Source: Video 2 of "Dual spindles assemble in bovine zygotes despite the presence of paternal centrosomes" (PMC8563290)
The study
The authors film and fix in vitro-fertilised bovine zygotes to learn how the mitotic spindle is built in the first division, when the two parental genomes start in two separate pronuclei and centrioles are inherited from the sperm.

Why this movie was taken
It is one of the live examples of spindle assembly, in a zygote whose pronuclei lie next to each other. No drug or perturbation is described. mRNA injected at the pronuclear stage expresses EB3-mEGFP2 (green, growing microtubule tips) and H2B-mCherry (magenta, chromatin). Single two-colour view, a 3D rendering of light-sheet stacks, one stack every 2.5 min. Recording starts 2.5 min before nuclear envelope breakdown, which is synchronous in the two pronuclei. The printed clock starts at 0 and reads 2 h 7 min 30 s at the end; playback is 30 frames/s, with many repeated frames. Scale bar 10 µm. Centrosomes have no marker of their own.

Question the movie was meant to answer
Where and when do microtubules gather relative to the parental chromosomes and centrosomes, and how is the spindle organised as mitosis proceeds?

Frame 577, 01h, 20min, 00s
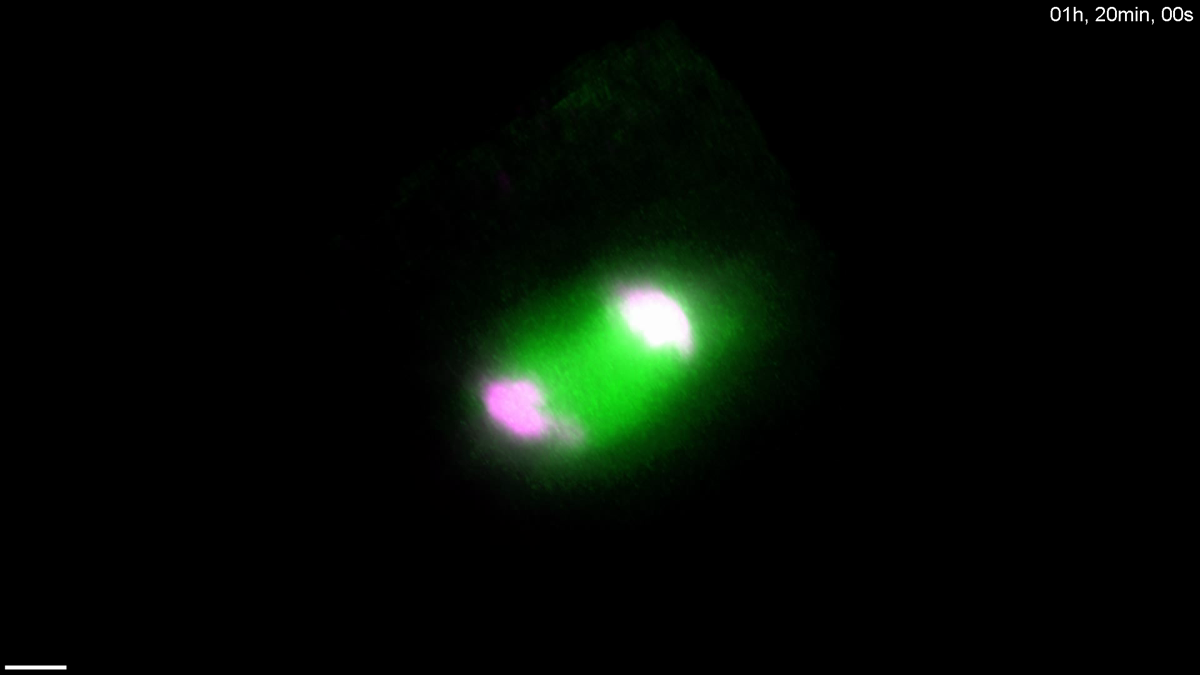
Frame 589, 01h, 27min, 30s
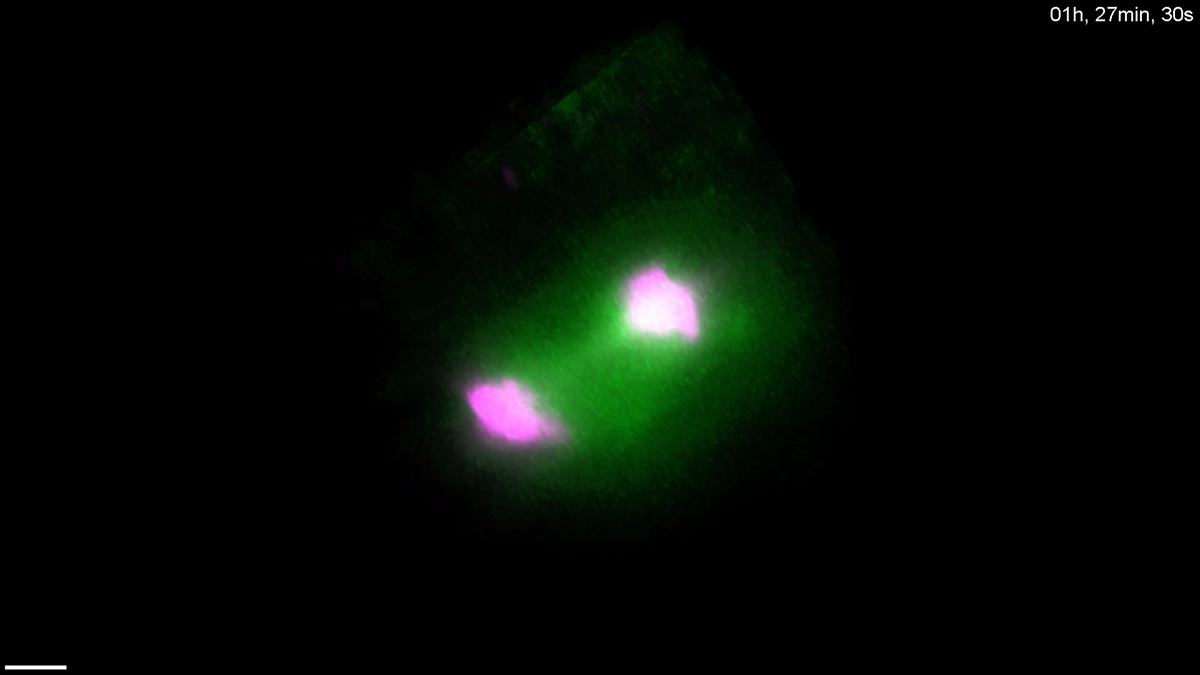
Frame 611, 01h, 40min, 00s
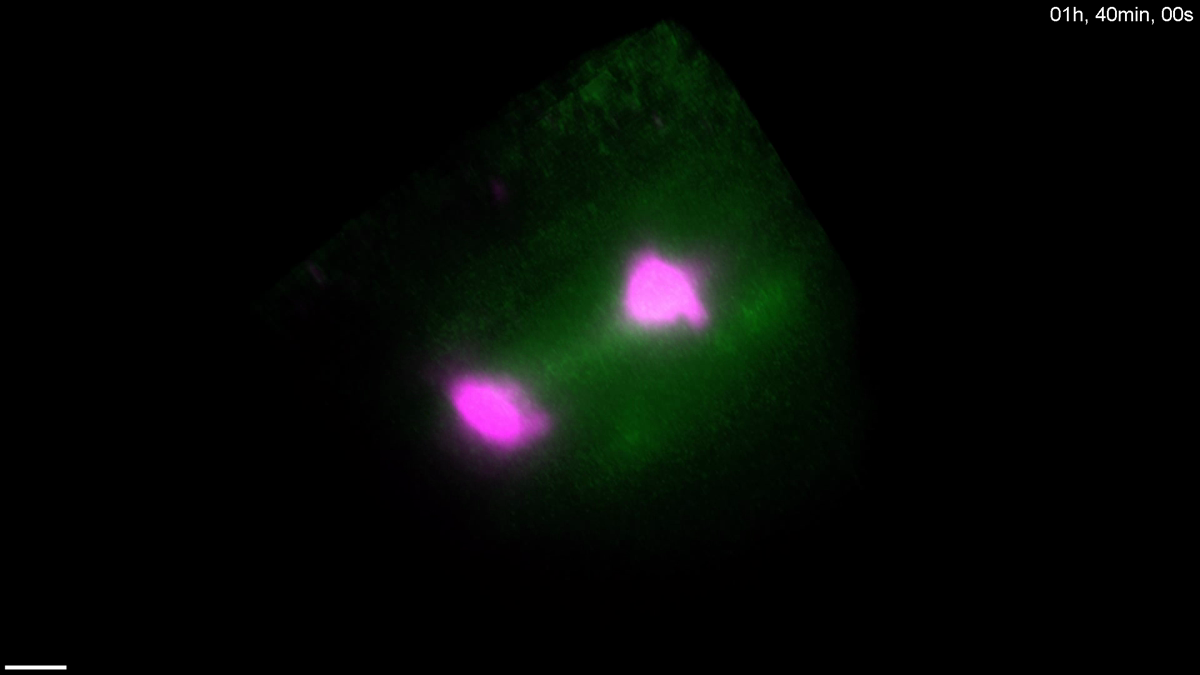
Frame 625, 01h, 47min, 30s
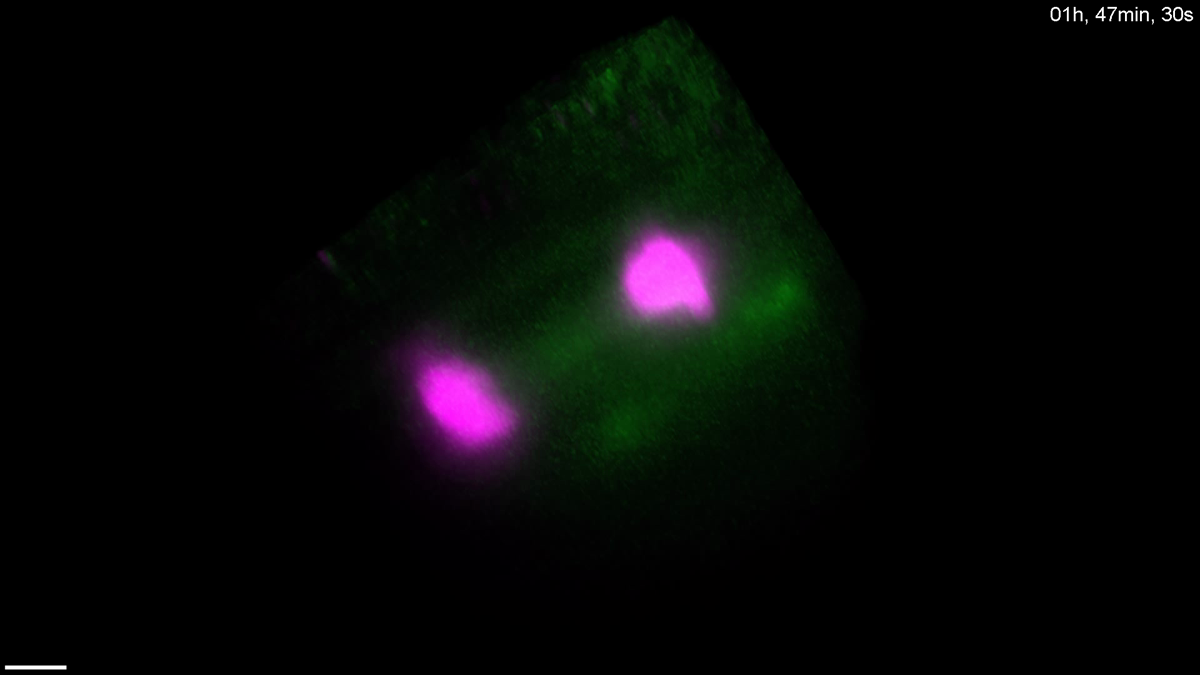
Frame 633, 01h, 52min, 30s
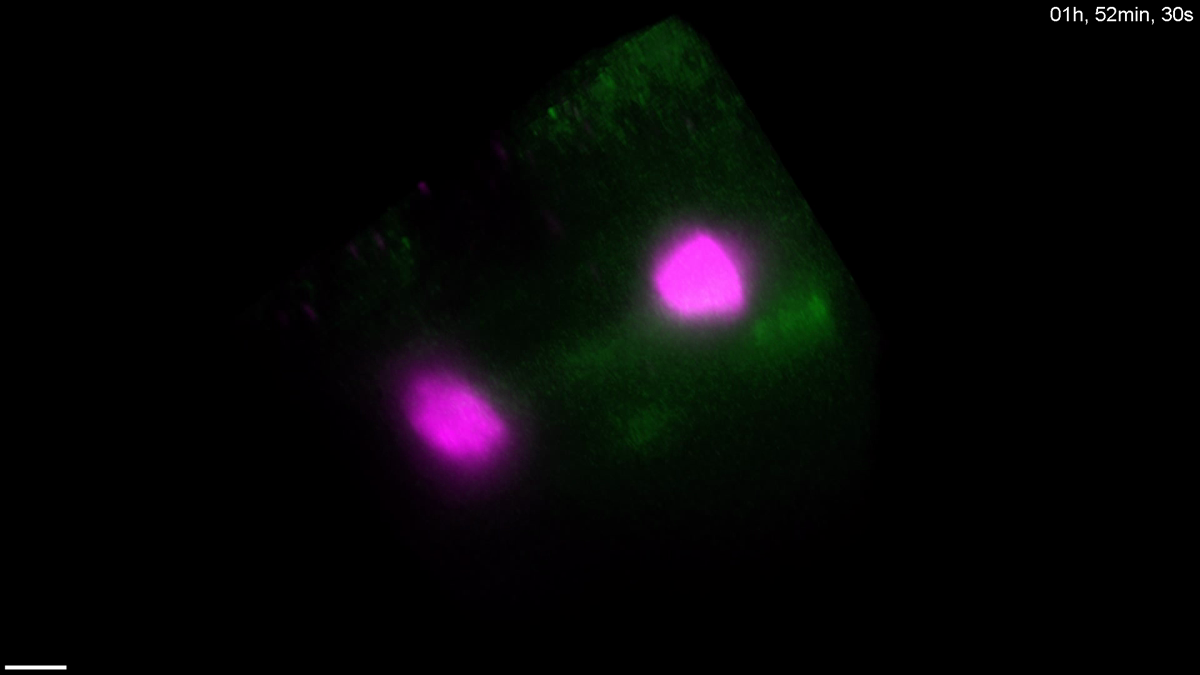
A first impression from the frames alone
Trailing chromatin points toward the place where the off-axis EB3 focus appears. Seen: at 1 h 20 min the residual EB3 body is displaced to one side of the line joining the sets, and the pale tail of the broad-pole set extends toward that side. By 1 h 35 min a separate EB3 focus lies just beyond the tail's tip, and the tail still points at it at 1 h 40 min. In projection the focus is nearer the original lower pole's position before the merger than is the set itself. Inference: that pole's centrosome may have been left inboard while most chromatids moved to a different part of the broad end, and some chromatids stayed connected to it. This would tie the broad pole, the trailing chromatin and the stray focus into one event. Spindle drift and overlap in depth could also create the alignment.

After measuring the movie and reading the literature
Trailing chromatin and side spot: link not shown
In one dividing cow zygote, one chromosome set trails a short tail on the same side as a microtubule spot, but the tail points only roughly at the spot, stops 11-18 µm short of it in projection, and no connecting microtubule bundle was detected, so the two may simply lie on the same side.

This report rests on one division. Three tests that the proposed link needs could not be run: depth, a centriole marker and kinetochore attachment.

In this zygote both asters sit on one pronucleus. A spindle forms there and the neighbouring genome's array merges with it, leaving one pointed and one broad pole. The first reader proposed that the broad pole's centrosome stayed inboard, tethering trailing chromatids.

The objects are real. The broad-pole set has an extension 3-6 µm inboard of its centre, and from frame 597 an EB3 focus stands above its surroundings (93 vs 75 at frame 605) and persists. They lie on the same side. However, the gap is 11 µm at frame 597 and 18.5 µm at 625, and the tail misses the bearing to the focus by 5-21 degrees in 6 of 7 time points and by 38 degrees in the last.

A direct test found no EB3 ridge between tip and focus at 0 of 7 time points, while the same test found the axial bundle at 5 of 7. It did find a weak H2B excess at frames 601 and 605, which a halo of the tail could explain but which counts against a clean negative.

The simpler source of the tail's direction is the tilted plate: 36 degrees before anaphase, with both sets keeping a similar tilt. Tilt does not explain why only one set trails. In Video 4 the set moving away from the visible centrosome also trails an arm, without a microtubule focus at its tip. That is one case, showing only that an arm can occur without a focus; the cause of lag is untested. Neither of the two other movies with a usable anaphase shows a tail paired with a focus.

The identity of the focus is open. It stays on the equator (0.45-0.58 of set separation), which suits a midzone remnant, although a stationary object between separating sets would do the same. Fixed telophases show one axial midzone, which weakens that reading. A displaced centrosome is equally likely: centrosomes are loosely held and only one is marked here at +50 min. Yet the last tracked pole corner was 16 µm from the later focus, moving away, and saturation hides the interval.

The source panel at +65 min shows the hooked set without comment. In human zygotes, lagging was not significantly associated with pole status.

Verdict: real tail, real focus, loose alignment, link unsupported. Whether the focus holds a centriole and enters the daughter with the other aster is suggested, not shown.

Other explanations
(1) Focus is an off-axis midzone/furrow remnant (about 40% for its identity). For: equatorial position; companion inboard spot nearer the axis. Against: compact, 14-21 µm off axis; fixed telophases in Figs. S2, S3 and Video 1 show one axial midzone. A nearly stationary object between two symmetrically moving sets would also stay equatorial, so position is weak evidence.

(2) Focus is the original lower centrosome, displaced (about 40%). For: lower pole corner fades before 55 min; authors mark only the upper centrosome at +50 min; centrosomes loosely held, sometimes at the midzone. Against: no centriole marker; last tracked corner was moving leftwards, away from the later focus; saturation blocks tracking.

(3) Other or de novo microtubule focus (about 20%). Video 1 gains an extra inboard focus beside one nucleus about frame 659.

(4) First reader's combined event, displaced centrosome with tethered chromatids (about 10%, compatible with identity 2). For: same side, rough alignment, weak H2B excess at 2 of 7 time points. Against: gap 11-18 µm and growing, EB3 bridge 0 of 7, arm without focus in Video 4.

(5) Display artefact: unlikely for tail and focus (several independent time points); projection could create the alignment.

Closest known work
PMC8563290 (opened, source; nearest): same zygote; loosely attached, missing-from-pole and midzone centrosomes. Left as new: the tail and the late off-axis focus in this one division, and that no link between them was detected.

PMC11199590 (opened at passages): human first mitosis; defocused poles, differing centrosome positions, lagging chromosomes in 5 of 31 embryos with no significant association with pole status. Same: first division, unfocused poles, lagging. Differs: species; no tail-to-focus geometry. It speaks against a general link between broad poles and lag.

PMC10177215 (abstract only): bovine sperm proximal centriole disappears by the end of first cleavage; a focus need not contain a centriole.

PMC4802056 (abstract only): centrosome-pole linkage in cancer cells.

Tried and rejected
- Depth test: not possible in these frames; no stereo reconstruction of the 20- or 55-min rotations was attempted.
- Lower pole tracking: corner drifts left and rounds off after about frame 353; saturation blocks continuity.
- First bridge test (rotated segments) was confounded by a brightness gradient: values were lower on one side and higher on the other. Replaced by a background-fitted ridge test with axial control: EB3 0 of 7, H2B weak excess 2 of 7.
- Matching corner in sister set: a small corner is visible by eye at frames 611-625 but its farthest point lies 2-3 µm outboard, so it does not support a symmetric tail; this counts against plate tilt as the sole cause.
- Furrow test: one-sided only, because the left daughter is dark on the line tested.
- Peak finding before frame 597: unstable at mask edges, not used.
- Four searches found no report of a tail-to-focus link.

